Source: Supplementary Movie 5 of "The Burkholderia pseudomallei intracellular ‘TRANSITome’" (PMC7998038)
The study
The authors profile gene expression of single B. pseudomallei bacteria at different stages of infection of RAW264.7 mouse macrophages, then delete genes of unknown function in strain 1026b and test the mutants in cell and mouse infections.

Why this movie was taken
It shows live RAW264.7 cells with bacteria lacking BPSS1860, a gene for a predicted outer membrane protein. Companion movies show wild-type bacteria and another mutant in the same way. Time-lapse bright field, no fluorescent marker. The two panels are the same video side by side: left untraced; right with individual bacteria traced in ImageJ, the green lines being drawn tracks and not a fluorescent signal. The large cells are the macrophages. No clock or scale bar is visible in the frames supplied. The general live-imaging methods give one frame per 5 min for 24 h, but the description of this movie states no interval, so its timing is uncertain.

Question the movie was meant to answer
How do the traced mutant bacteria move, and what happens when they meet host cells?

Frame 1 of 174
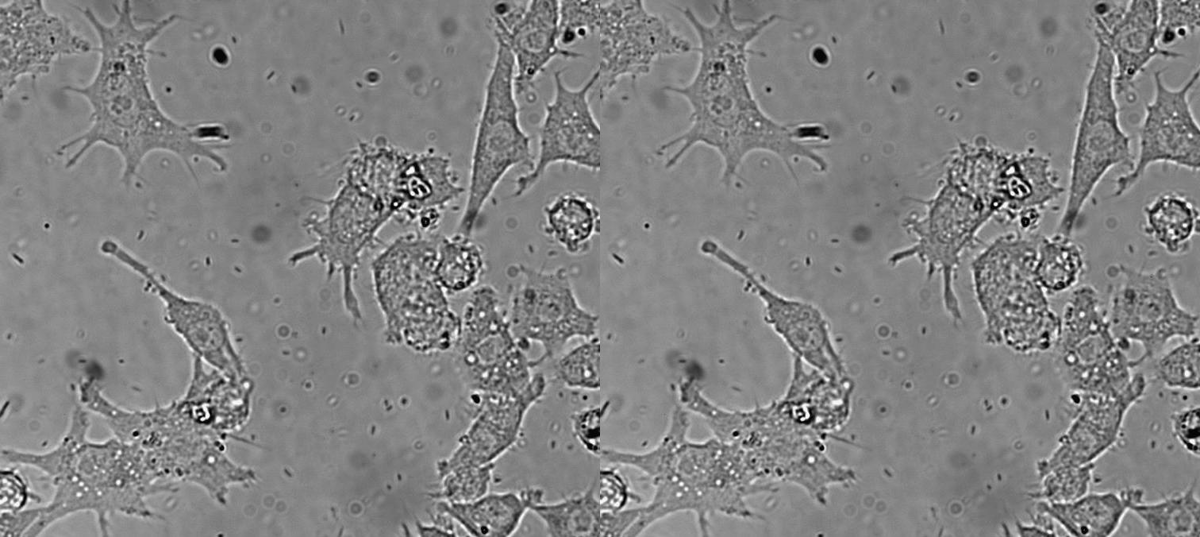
RAW264.7 macrophages are adherent phagocytes that crawl and probe with actin-driven protrusions, engulfing bacteria they touch. B. pseudomallei is a flagellated rod that, in other work, swims to host cells, enters them, breaks out of the phagosome using type III secretion, moves on polymerised actin and fuses neighbouring cells through its type VI system. This strain lacks BPSS1860, a predicted outer membrane protein; because that surface is what touches the host, the loss could alter swimming, adhesion or uptake, and the tracks will test how these bacteria travel and how encounters end.

At the start most macrophages are alive and attached: several are stretched or star-shaped with long processes and intact outlines, and some show a visible nucleus. Others are rounded and ruffled, perhaps loosely attached, dividing or stressed, and a few contain refractile vacuoles, which suggests engulfed material but does not identify it. Short dark rods of bacterial size lie in the medium between cells, probably the mutant bacteria; one still frame cannot separate swimmers from drifting or stuck ones, nor show which cells are already infected. Nothing has been traced yet, and I see no clear sign of widespread lysis or of large fused cells.

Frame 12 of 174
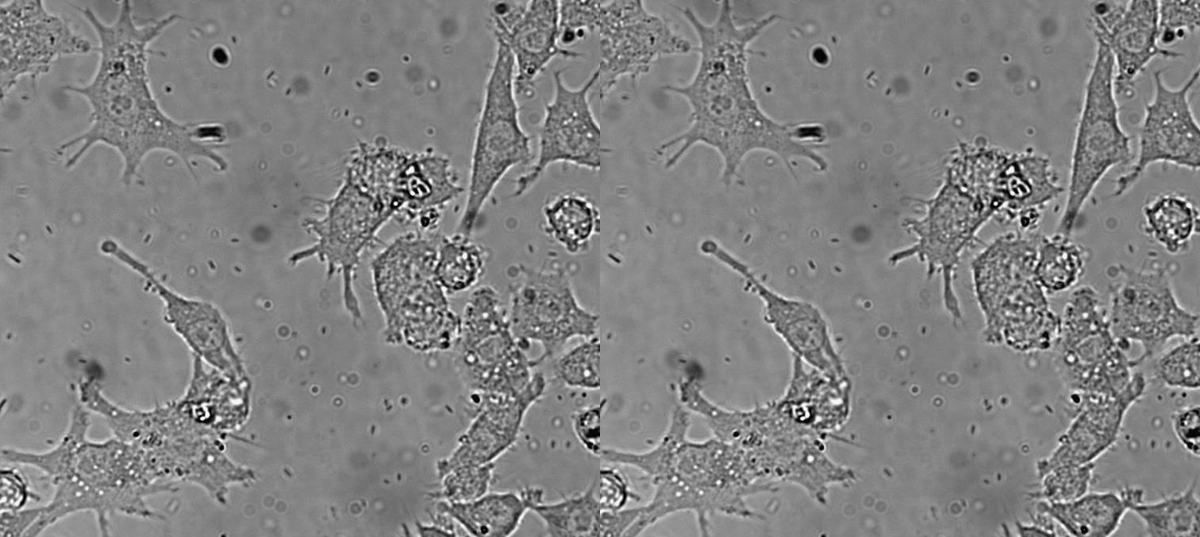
Two bacterial behaviours are separating while the macrophages hold almost still. Many rods stay near their starting point, like the one lying beyond the tip of the long macrophage process, so they are jiggling or stuck rather than swimming. A neighbouring one goes from an end-on dot to a lengthwise rod while drifting about half a body length, which fits Brownian tumbling. Others travel: a rod in the bay framed by the curved macrophages advances roughly a body length per frame for the first few frames, nose first toward the cell margin, and is then lost there. A run along the body axis points to flagellar swimming, although its end could be contact, a change of depth or poor contrast at the margin.

The macrophages keep their processes, outlines and vacuoles essentially unchanged. RAW264.7 cells normally ruffle and crawl within minutes, so this stillness suggests these frames span seconds rather than the nearly an hour that 5-min intervals would imply. I see no clear uptake, fusion or lysis.

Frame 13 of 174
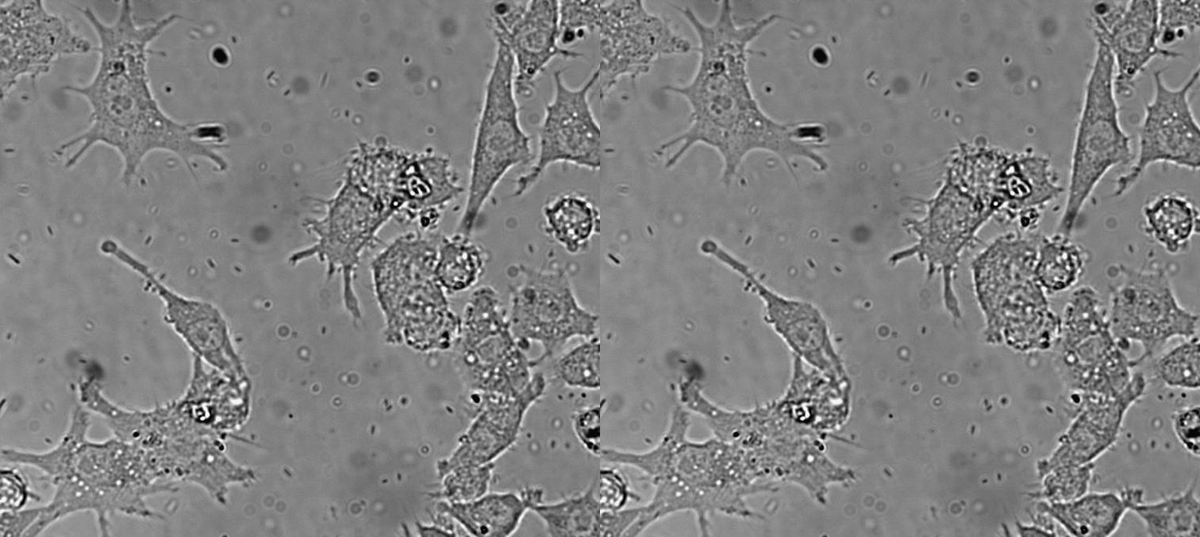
The bacteria in view are mostly not travelling. The rods around the long macrophage process, and the small one in the bay between the curved cells, shift by only a small fraction of a body length and change angle slightly, so over this single step they are resting rather than swimming; one step cannot tell attachment to the substrate from slow Brownian drift. A few faint, blurred specks appear where there were none, including in that bay. They could be motile bacteria passing through the focal plane, but one frame gives them no path or speed, and debris is possible.

The small dark bodies clustered against the base of the process, and a rod close to the same cell's flank, also stay put. If these are bacteria, proximity has not yet led to visible engulfment: the macrophage margin forms no new cup or ruffle around them. The macrophages are otherwise unchanged, and with no track drawn, this step says nothing yet about how loss of BPSS1860 affects motility.

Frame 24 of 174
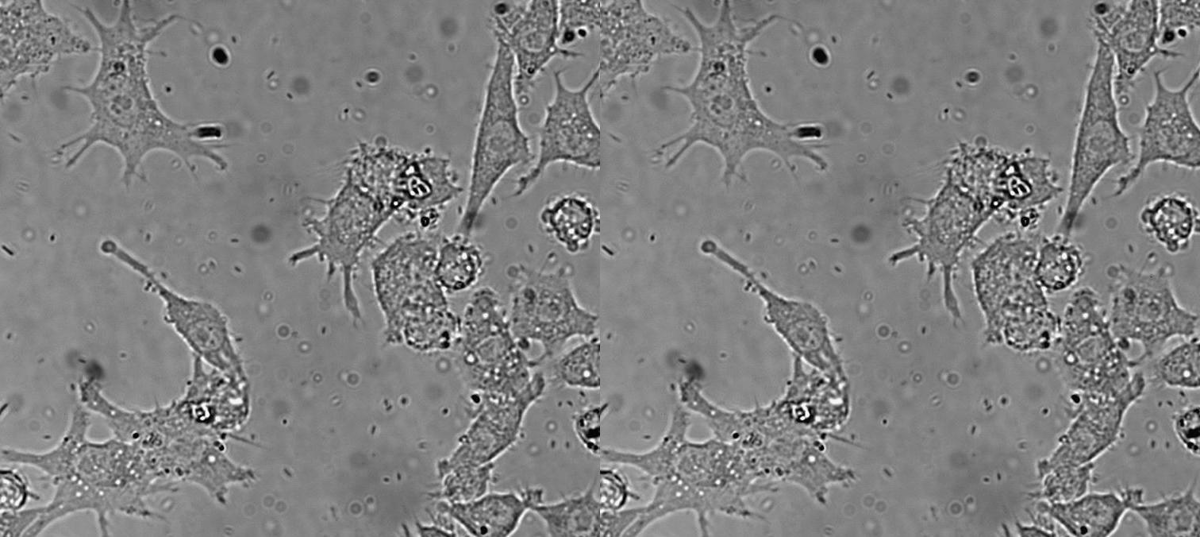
The mutant bacteria near the elongated macrophage are drifting and turning freely rather than swimming or being held. The rod beyond the tip of its process swings from one tilt to another, then looks like a compact dot as if seen end-on, and meanwhile wanders about a body length. Its longer neighbour also swings and shifts by more than half its own length. A tethered rod would pivot about one point and a stuck one would not move, as a dark speck fixed to the substrate nearby does not; turning together with wandering fits Brownian motion of suspended, non-swimming bacteria. It does not show whether their flagella are intact.

Other specks close to the macrophage's flank shift or come and go without a path I can follow. The small bodies at the base of its process stay outside it, and no phagocytic cup forms around them. Macrophage shapes are nearly fixed, except that one rounded cell swells a small bleb from its edge, away from this group. So small a change again favours a short elapsed time. No track has appeared, so the effect of losing BPSS1860 is still untested.

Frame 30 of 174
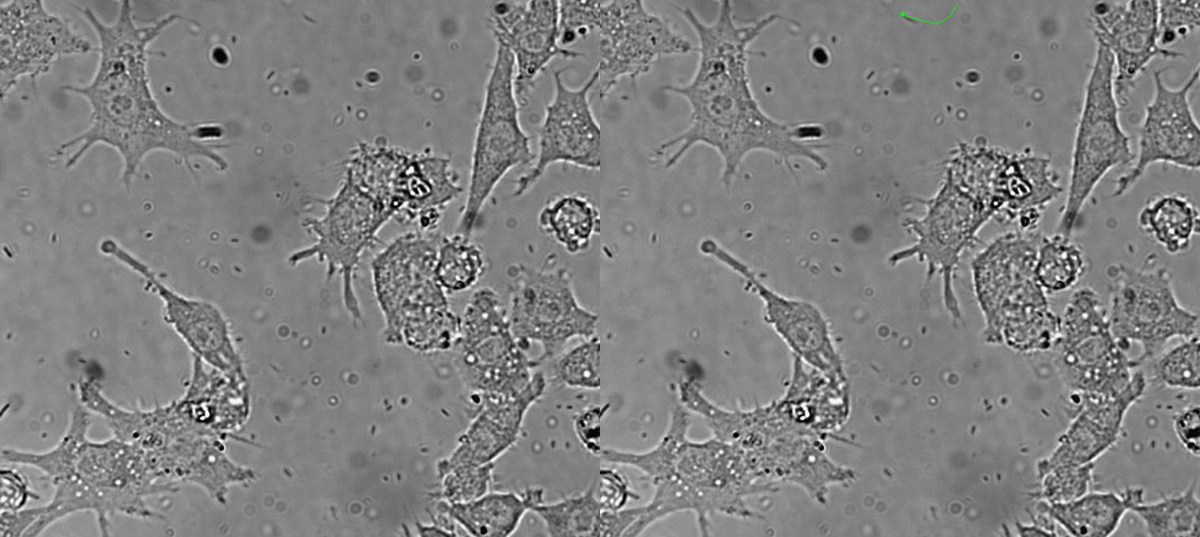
A mutant bacterium has now been traced, and it is probably swimming. It enters from the open edge of the field, then bends in one smooth arc toward the star-shaped macrophage, advancing one and a half to two body lengths per frame before slowing sharply at the last step. Brownian motion would give a jagged path, and bulk flow should carry nearby free particles along too, whereas the rods beyond the long macrophage process only jiggle. An untraced rod also runs straight away from the flank of the elongated macrophage, in a different direction. Flagellated bacteria elsewhere often curve when swimming close to a surface, which may explain the arc. So losing BPSS1860 apparently does not abolish motility, although these few runs cannot show whether speed or turning differs from wild type.

The slowdown happens in open medium, before any contact, so the host cell has not captured the bacterium; it may be pausing, reorienting or starting to stick. Heading toward a macrophage once is not evidence of chemotaxis. The macrophages keep their shapes, and I see no uptake.

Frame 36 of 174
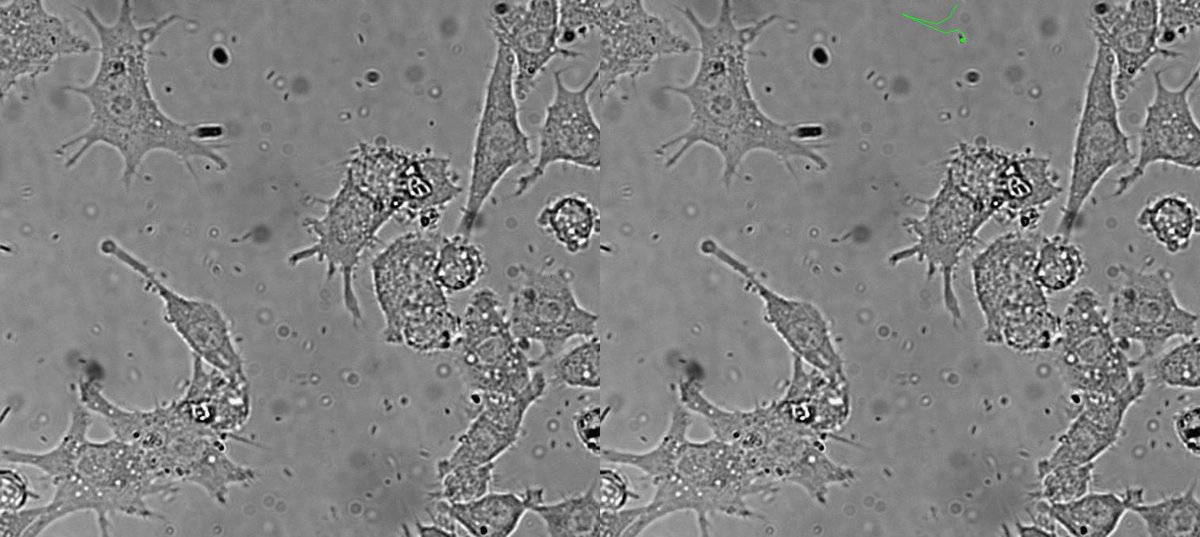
The traced mutant has reversed rather than stuck. From the point where it slowed, it doubles back sharply and runs away from the star-shaped macrophage, fastest in the first two steps, then shortens each step and curls in nearly the same spot. The earlier slowdown therefore now looks like the pause before a turn, made without touching a host cell. Polarly flagellated bacteria in other work reverse by switching flagellar rotation, so this probably shows that the mutant's motor still runs and switches. The new near-stop could be another reorientation, brief surface adhesion or swimming out of the focal plane.

An untraced rod enters the gap between the elongated macrophage and the central cluster, advancing and changing angle within a few frames, so motility is not confined to one cell. Meanwhile the rods at the open edge beyond the process tip change tilt and drift only slightly, as suspended, non-swimming bacteria do. The macrophages do not visibly respond, and no uptake is apparent.

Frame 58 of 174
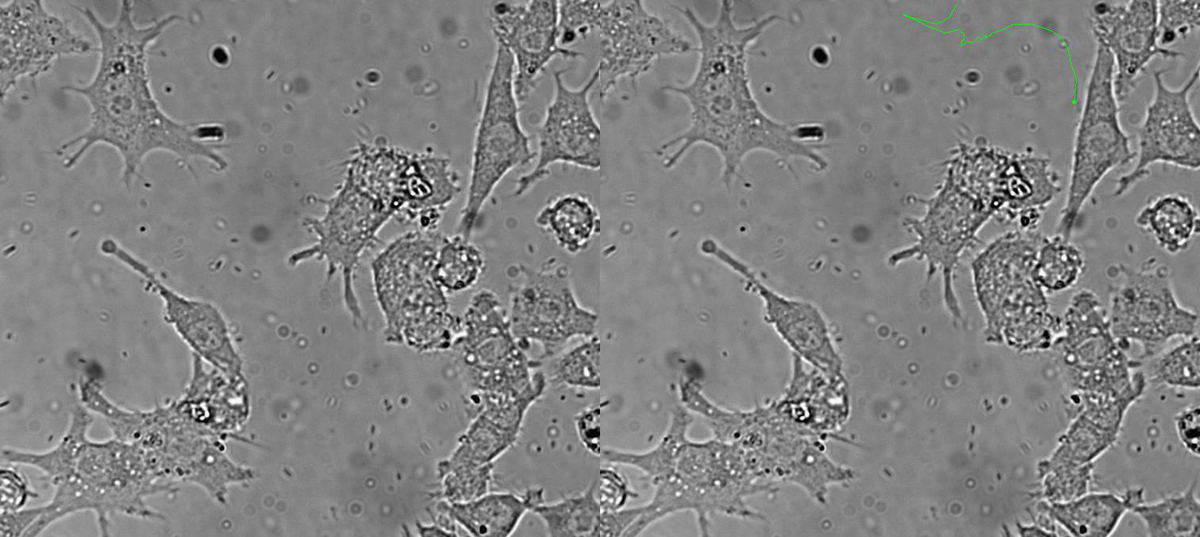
The traced mutant keeps swimming and reaches the side of a host cell without visibly being caught. For the first half of the interval it only zigzags, gaining about three body lengths in all, then it accelerates into a long, smooth run that arcs toward the spindle-shaped macrophage. Its earlier near-stop was therefore reversible: a reorientation or brief surface adhesion, not permanent sticking. A pause followed by a fast, directed run again points to an active flagellar motor.

Near the macrophage the path turns within a few frames and follows the cell's flank, leaving a gap of roughly a body length or two. Swimming bacteria elsewhere are deflected along walls by hydrodynamic and steric effects, which could explain this turn without chemotaxis or receptor binding. The last step along the flank is the longest of the run, about two and a half body lengths, so the cell is not braking it.

The macrophage margin forms no ruffle or cup, so this is a close approach rather than demonstrated adhesion or uptake. The untraced rod in the gap beside the central cluster pauses, runs back the way it came, then reverses and leaves, which confirms it as a second swimmer that also reverses in open medium.

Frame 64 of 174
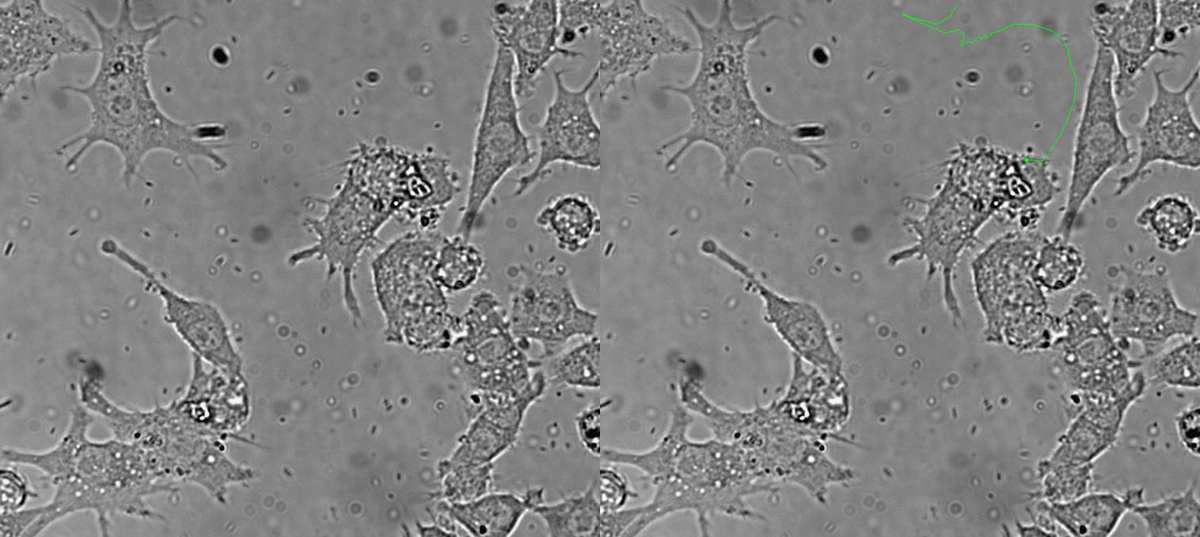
The mutant bacterium leaves the spindle-shaped macrophage and swims to a second host cell, so its first close approach did not become stable attachment. The gap to the first cell widens as the bacterium curves toward the vacuole-containing macrophage in the central cluster, with its body aligned along the path, as expected of a rod driven by flagella. It nearly stops once in open medium but then resumes, so a pause need not involve a host cell.

At the second macrophage's upper margin, the bacterium takes a shorter step, then turns sharply and runs along the edge. Collision with the cell surface and steric deflection probably explain the turn. Weak, transient adhesion could also contribute, though in bright field the bacterium might instead be passing just above the margin.

The macrophage forms no visible cup or new ruffle, so uptake is not shown. Without BPSS1860, this bacterium still moves from one host cell to another, but whether it binds less firmly than wild type remains open.

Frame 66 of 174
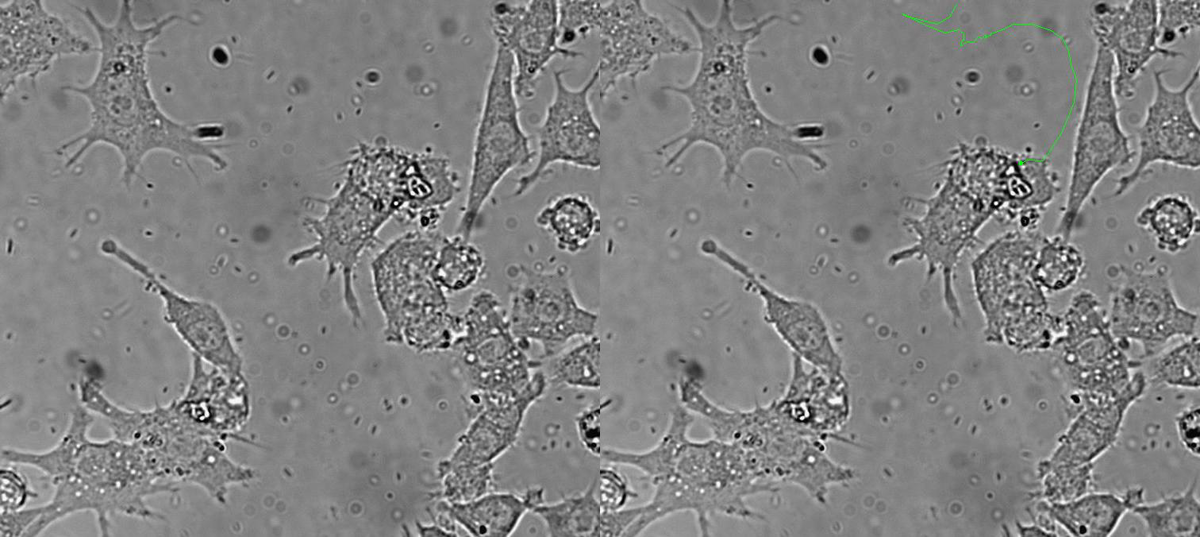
The mutant bacterium is slowing to a near-stop at the second macrophage, the first time it has done so against a host cell rather than in open medium. After its turn along the upper margin, it makes a step shorter than a body length, then an even smaller one, ending beside the large refractile vacuole and within or just over the cell's outline. Drag against the ruffled surface or early adhesion, by a pole or flagellum, would explain this. If adhesion is the cause, BPSS1860 is not essential for initial contact.

Two short steps are weak evidence, though, because this bacterium has paused and resumed before. Bright field also cannot tell whether it lies on top of the macrophage, against its edge or beneath it, so its nearness to the vacuole does not mean it is inside. The macrophage forms no visible cup or ruffle. Whether the bacterium stays put over coming frames will separate capture from another pause.

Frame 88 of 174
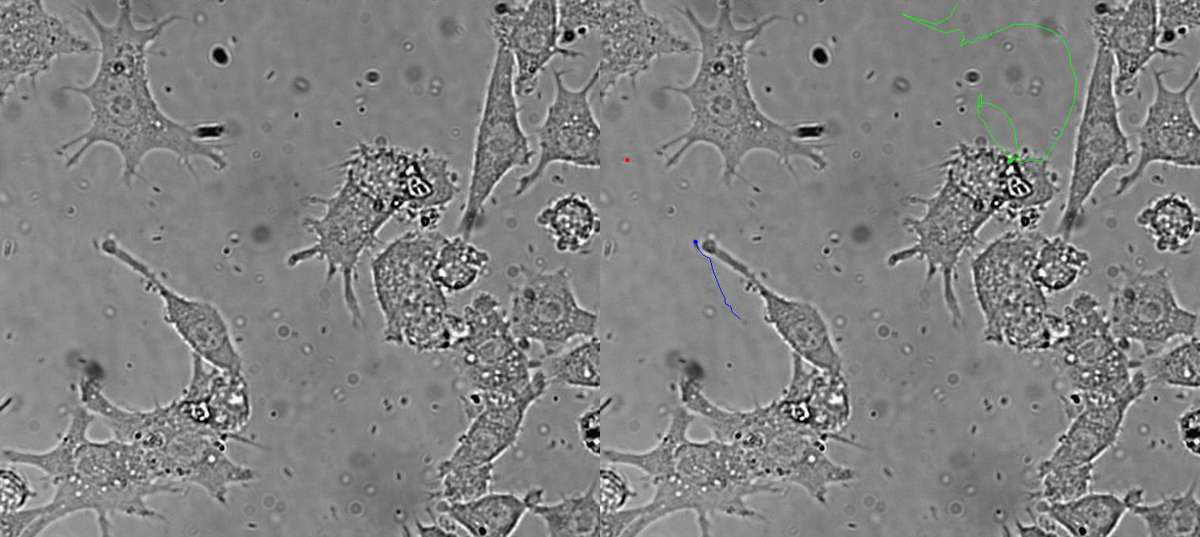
The near-stop at the second macrophage was not capture: the first traced mutant leaves within a few frames, so if it adhered, the hold was brief and reversible. It swims about two body lengths per frame into open medium, slows, doubles back and hovers within a small area, then loops round to the same macrophage margin, where it stops again. These repeated stops and reversals again suggest a motor that switches direction. Curved swimming near a surface could explain the return without attraction to the host.

A second traced mutant starts in the bay beside the elongated macrophage and moves more slowly, wavering at first and then straightening. It skirts the macrophage's process and passes close round its tip without being visibly held. Nearby rods stay put, which argues against bulk flow. A third bacterium is only just marked, so it has no path yet.

Neither macrophage forms a visible cup. Mutants thus revisit host cells without demonstrated uptake, but only wild-type tracks could tie this to losing BPSS1860.

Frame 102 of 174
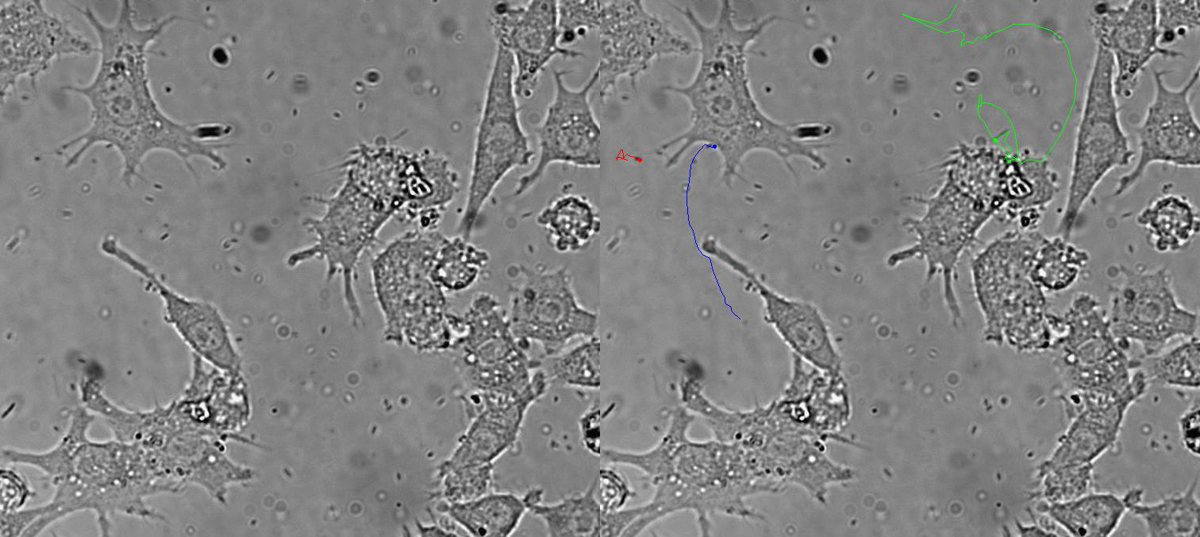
The second traced mutant swims from one macrophage to another, so flagellar motility carries it across open medium as it did the first. After clearing the elongated macrophage's process tip, it runs at roughly a body length per frame in a smooth arc, then enters the concave margin between two processes of the star-shaped macrophage. There it turns along the edge and its last steps shorten. Steric trapping in the recess, drag or early adhesion could each slow it, and the first mutant's history warns against calling this capture.

That first mutant lingers at the vacuole-containing macrophage for much of the interval, then appears to move off again. This was its longest hold there, yet probably still reversible.

The third mutant zigzags within a body length or two before edging toward a process of the star-shaped macrophage. Frequent reversals, a loose tether or Brownian motion could explain this. The macrophages form no visible cups.

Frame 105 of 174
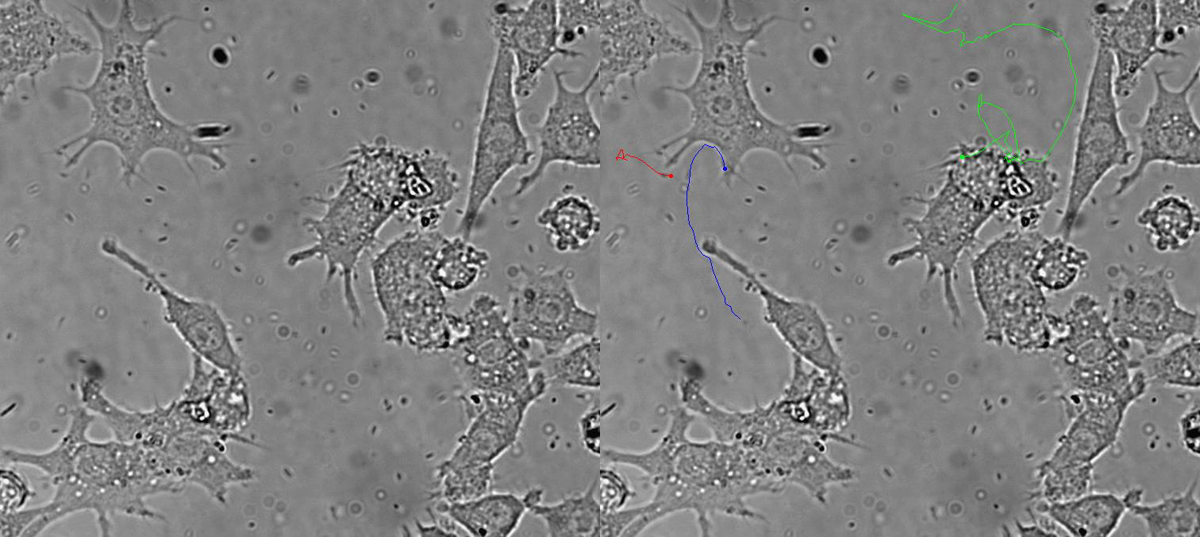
All three traced mutants are now swimming along or close to macrophage surfaces, and none is visibly held. The second leaves the recess of the star-shaped macrophage by following the edge out along a process, each step longer than the last. Its slowdown there was therefore not capture; steric guidance by the cell wall explains an edge-following exit without receptor binding.

The third barely moves for one frame, then makes two steps longer than a body length past the tip of another process of that cell. This straight burst weakens the Brownian and fixed-tether readings of its zigzag; frequent reversals, or a tether that let go, fit better.

The first has not swum off as I suggested: it runs along the upper margin of the vacuole-containing macrophage with shortening steps, through a fringe of fine protrusions that could add drag or brief adhesion. No cup forms around any of them.

